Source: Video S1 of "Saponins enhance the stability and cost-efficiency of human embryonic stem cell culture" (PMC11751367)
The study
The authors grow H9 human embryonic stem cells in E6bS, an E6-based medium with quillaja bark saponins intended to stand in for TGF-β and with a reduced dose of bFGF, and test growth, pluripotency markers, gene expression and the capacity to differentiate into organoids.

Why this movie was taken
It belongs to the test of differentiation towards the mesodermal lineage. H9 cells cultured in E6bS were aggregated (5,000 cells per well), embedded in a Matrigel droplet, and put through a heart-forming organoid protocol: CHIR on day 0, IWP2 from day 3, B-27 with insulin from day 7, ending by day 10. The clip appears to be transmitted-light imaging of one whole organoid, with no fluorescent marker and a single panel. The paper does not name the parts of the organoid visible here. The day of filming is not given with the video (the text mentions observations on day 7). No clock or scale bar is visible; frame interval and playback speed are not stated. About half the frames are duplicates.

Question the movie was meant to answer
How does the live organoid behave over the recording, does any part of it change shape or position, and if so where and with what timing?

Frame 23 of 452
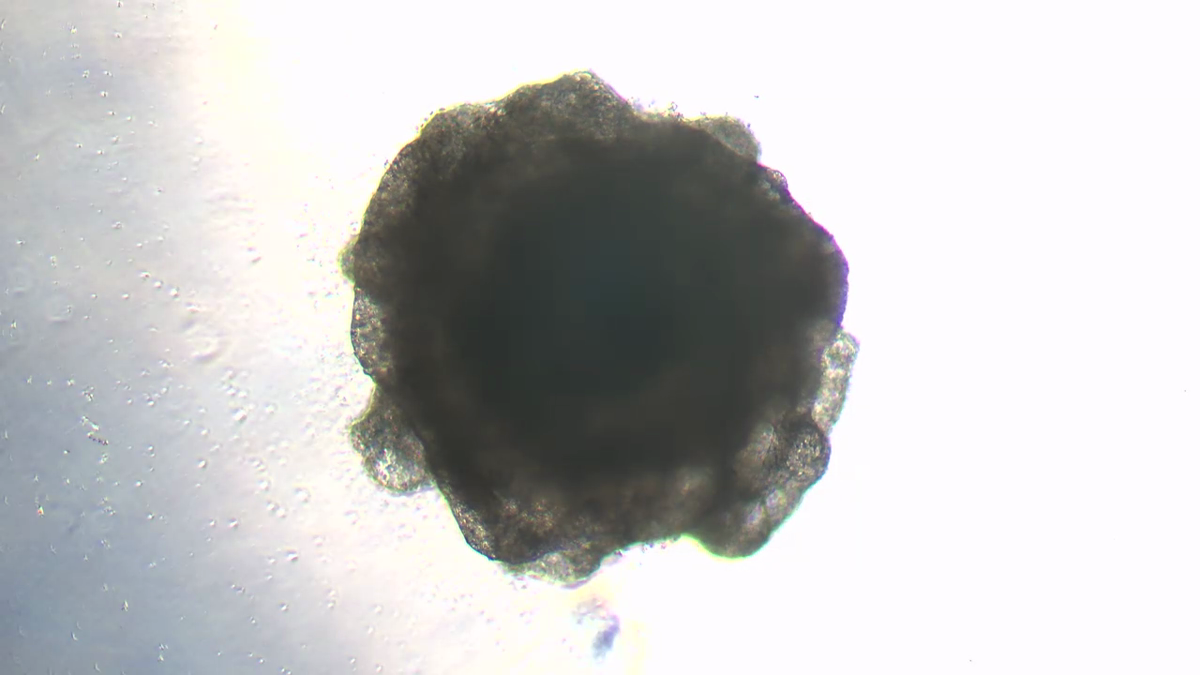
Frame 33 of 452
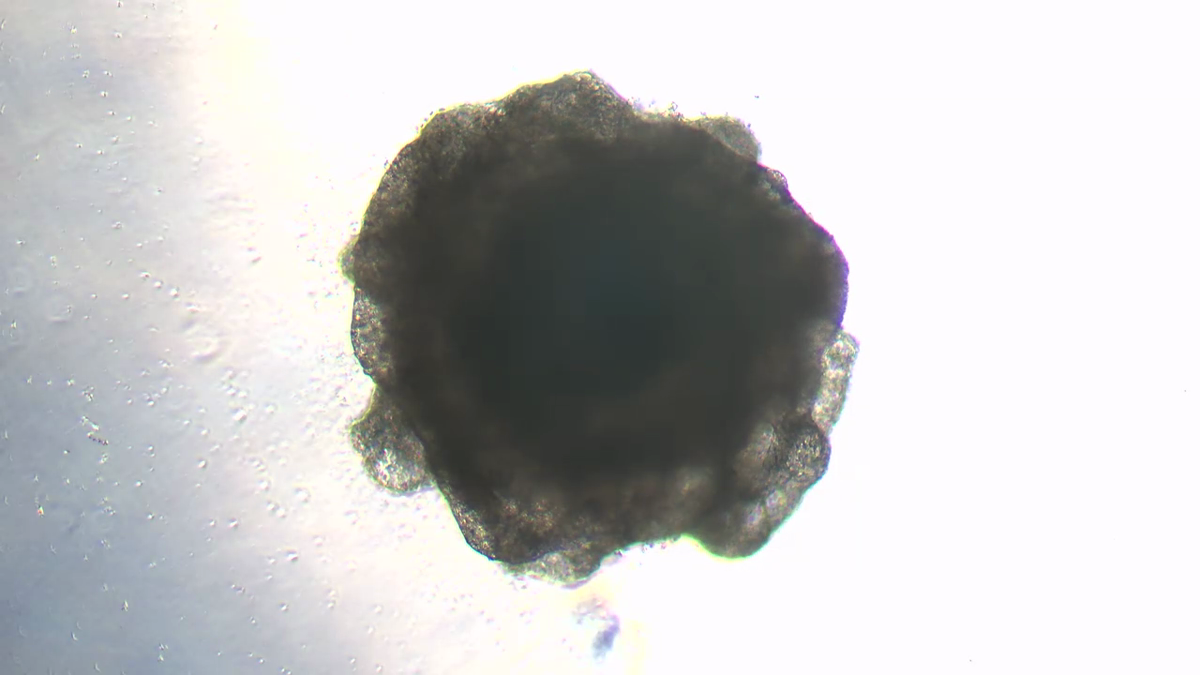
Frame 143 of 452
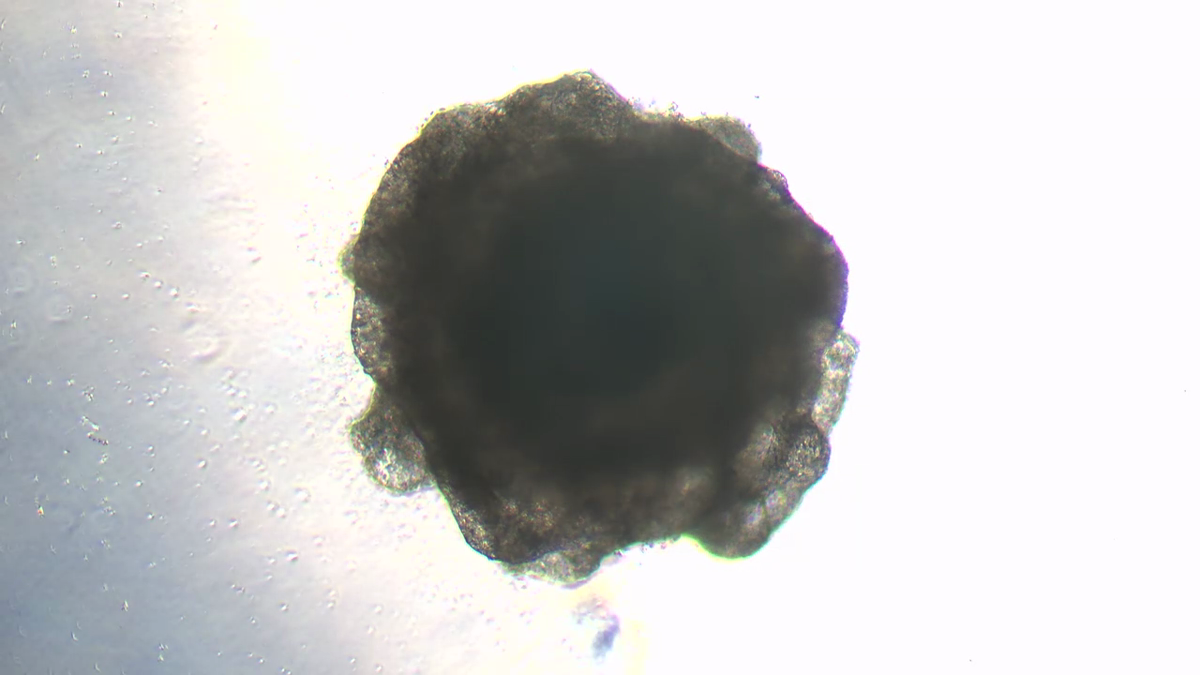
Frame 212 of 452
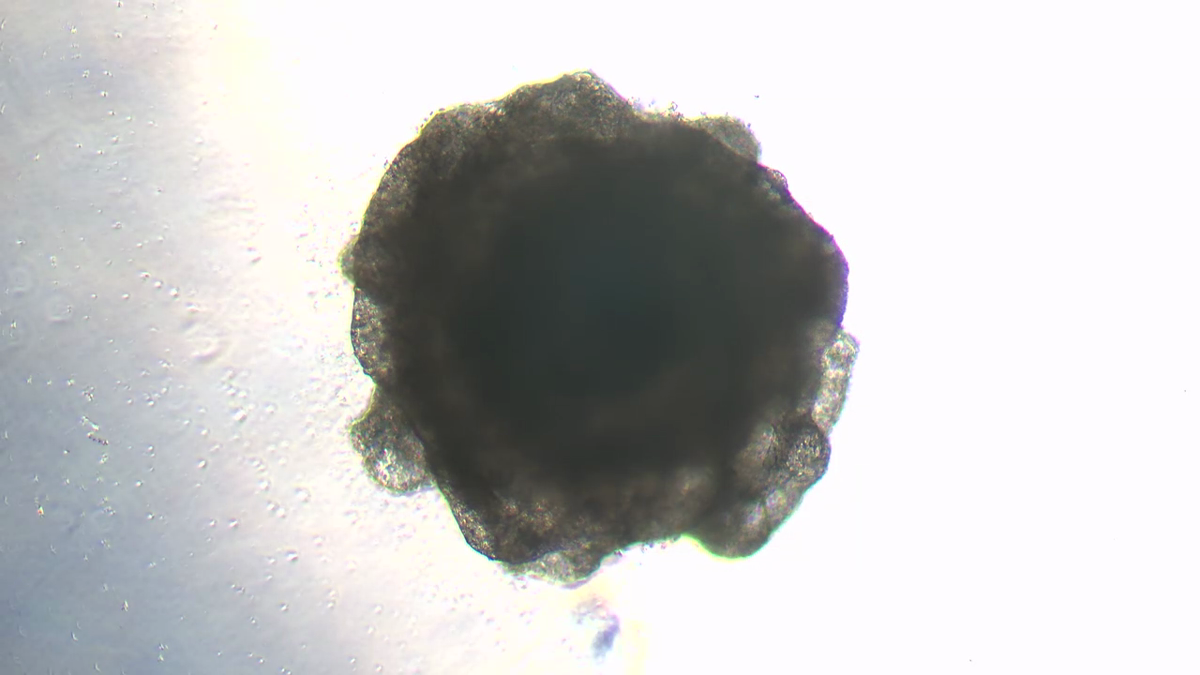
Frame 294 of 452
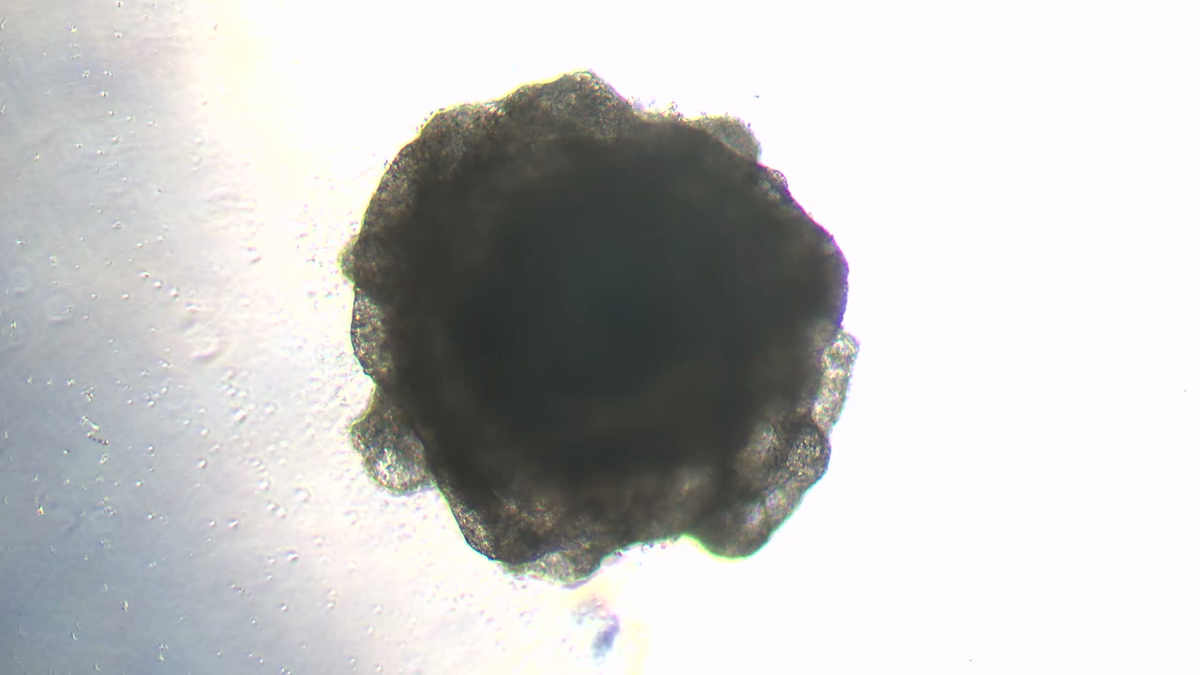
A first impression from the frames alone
The organoid beats spontaneously as a coordinated unit, eleven times. The kymograph across the left-hand rim shows eleven brief, same-direction deflections, matching upstrokes noted at about frames 14, 57, 99, 143, 179, 221, 266, 309, 352, 398 and 444. Each has a fast pull and a slower return to the same resting line. The particles outside do not move, so a stage knock is unlikely. Coupled, rhythmically firing cardiomyocytes are the likeliest source (inference, no marker). The stroke is only about 1 pixel, so the contraction is almost invisible in single stills and would be missed by eye.

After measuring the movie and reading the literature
Heart organoid beats; one beat differs
This one lab-grown heart organoid beats eleven times in the clip, as its authors say, but its rim twists in two stages rather than moving as one, and one of the eleven beats comes early and moves the left and upper-left rim differently.

What this movie cannot test comes first: it has no dye, blocker, frame rate, control or second recording, so the cause of the motion and its electrical origin are inferred.

The organoid beats, 11 of 11 times in the one movie. Rim texture is pulled quickly and released slowly, by 0.9-1.5 pixels in the most mobile lobes and less elsewhere. Dish particles stay within about 0.04 pixel at those frames; slow drift and an encoder step at frame 300 occur at other times. The first reader is right on this, and so is the paper, which reports beating on day 7, cites this video and shows MYL7/cTnT-positive tissue beside what looks like the same organoid. The headline is already published.

"Same direction" and "a coordinated unit" need correcting. The rim twists slightly clockwise, then back past rest, and the right side lags the lower left by about 2.6 frames; a lag is present in 11 of 11 beats. Whether conduction, uneven force or passive dragging produces it is untested; motion order need not follow excitation order. Ordered activation in such organoids is known from calcium imaging in the protocol paper, the nearest result.

One beat of the 11, the fifth, differs. It follows after 36 frames, against 43.8±1.9 for the other nine intervals. Its upper-left rim shortens 0.7 frame before the upper right; in 10 of 10 other beats it follows by 1.4-2.0 frames. Of 24 rim sectors, 18 stray further from the common path than in any other beat, most on the left and upper left. Not everything changed: top to upper right keeps its normal path, and half-times at the top and most of the right side are normal.

A frame jump falls inside this beat, so I tested artefacts. Beat 11 has a similar jump and stays on path. Allowing any mixture of any two states of a regular beat leaves the fifth 0.240 pixel away, the others at most 0.064. Simulated loss or blending did reverse the order in 6 of 1,296 trials, so order alone is not proof. Lost frames before the beat could still explain the short interval; my test for them was inconclusive.

The pattern change is probably real (85%). A trigger at another site is the leading reading (60%); incomplete recovery is a rival, and resetting is not shown. In mouse cultures, larger origin shifts went with longer intervals, not shorter, which speaks against an easy analogy. What remains new is one odd beat in one organoid: a pointer for calcium imaging that says nothing about the saponin medium.

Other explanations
Stage or dish movement (<1%): surroundings within about 0.04 px at beat times.
Codec or keyframes as cause of the beats (<2%): blips every 29 frames and a step at frame 300 do not match 41-46 frame beats.
Non-cardiac contraction (about 2%): pixels alone cannot exclude it.
Beat 5, frames lost or blended (about 15% for the pattern). Against: beat 11 has a similar one-frame jump (0.97 against 1.15) and stays on path (0.045). Simulated loss never exceeded 0.064; loss plus blending reached 0.19 from the path, a narrow margin, so I allowed any mixture of any two states of a regular beat: beat 5 is still 0.240 away, the others at most 0.064. A stale or delayed block cannot explain sectors that leave their own path, and 18 of 24 do. For: loss or blending reversed the upper-left/upper-right order in 6 of 1,296 simulations, so reversal alone is not proof.
Beat 5, interval short only because diastolic frames were lost (about 20%): NOT excluded. It would also give a normal next interval. Relaxation before beat 5 showed no step larger than in other beats, but late relaxation is too flat for that to be a strong test.
Beat 5, same pacemaker with incomplete recovery changing conduction or force (about 20%): not separable without a dye.
Synchronous contraction of the whole organoid (the reader's 'unit'): contradicted by the lags, 11 of 11.

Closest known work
PMC11751367 (source; opened): reports the beating; no motion analysis.
PMC8192303 (nearest; protocol source; opened by keyword): these organoids start contracting on d7-d10; calcium imaging shows 'typically, a circular beating pattern', and 'in individual HFOs, a wavefront-like propagation from a distinct initiation point'. Same: organoid type, stage, ordered activation. Differs: patterns described across organoids; no change between beats or early beat in the passages read; its videos were not opened. Left as new: only one beat of different pattern in one organoid, seen in bright field.
PMC9541716 (opened by keyword): in mouse ventricular cultures the site of origin switches often. Differs: monolayer, electrodes; and larger changes of origin went with longer intervals, the opposite of beat 5.
PMC12900431 (opened by keyword): imposed light stimuli reset human cardiomyocyte spheroids.
PMC11838751 (opened by keyword): 3D activation maps of cardiac organoids.
PMC7511828 (opened by keyword): contraction order need not follow excitation order.
PMC6773847 (search opening only): beat rate variability in stem-cell cardiomyocytes.

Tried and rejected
Stage movement, codec blips and duplicate frames as the cause of the beats. Lost, blended or locally stale frames as the whole cause of beat 5's pattern. My earlier statement that frame loss cannot reverse the order is withdrawn: 6 of 1,296 simulations did. A search for lost diastolic frames before beat 5 was inconclusive. Absolute beat rate and stroke in micrometres: not given, for lack of frame rate and calibration. A first strain-lag script failed and was corrected.

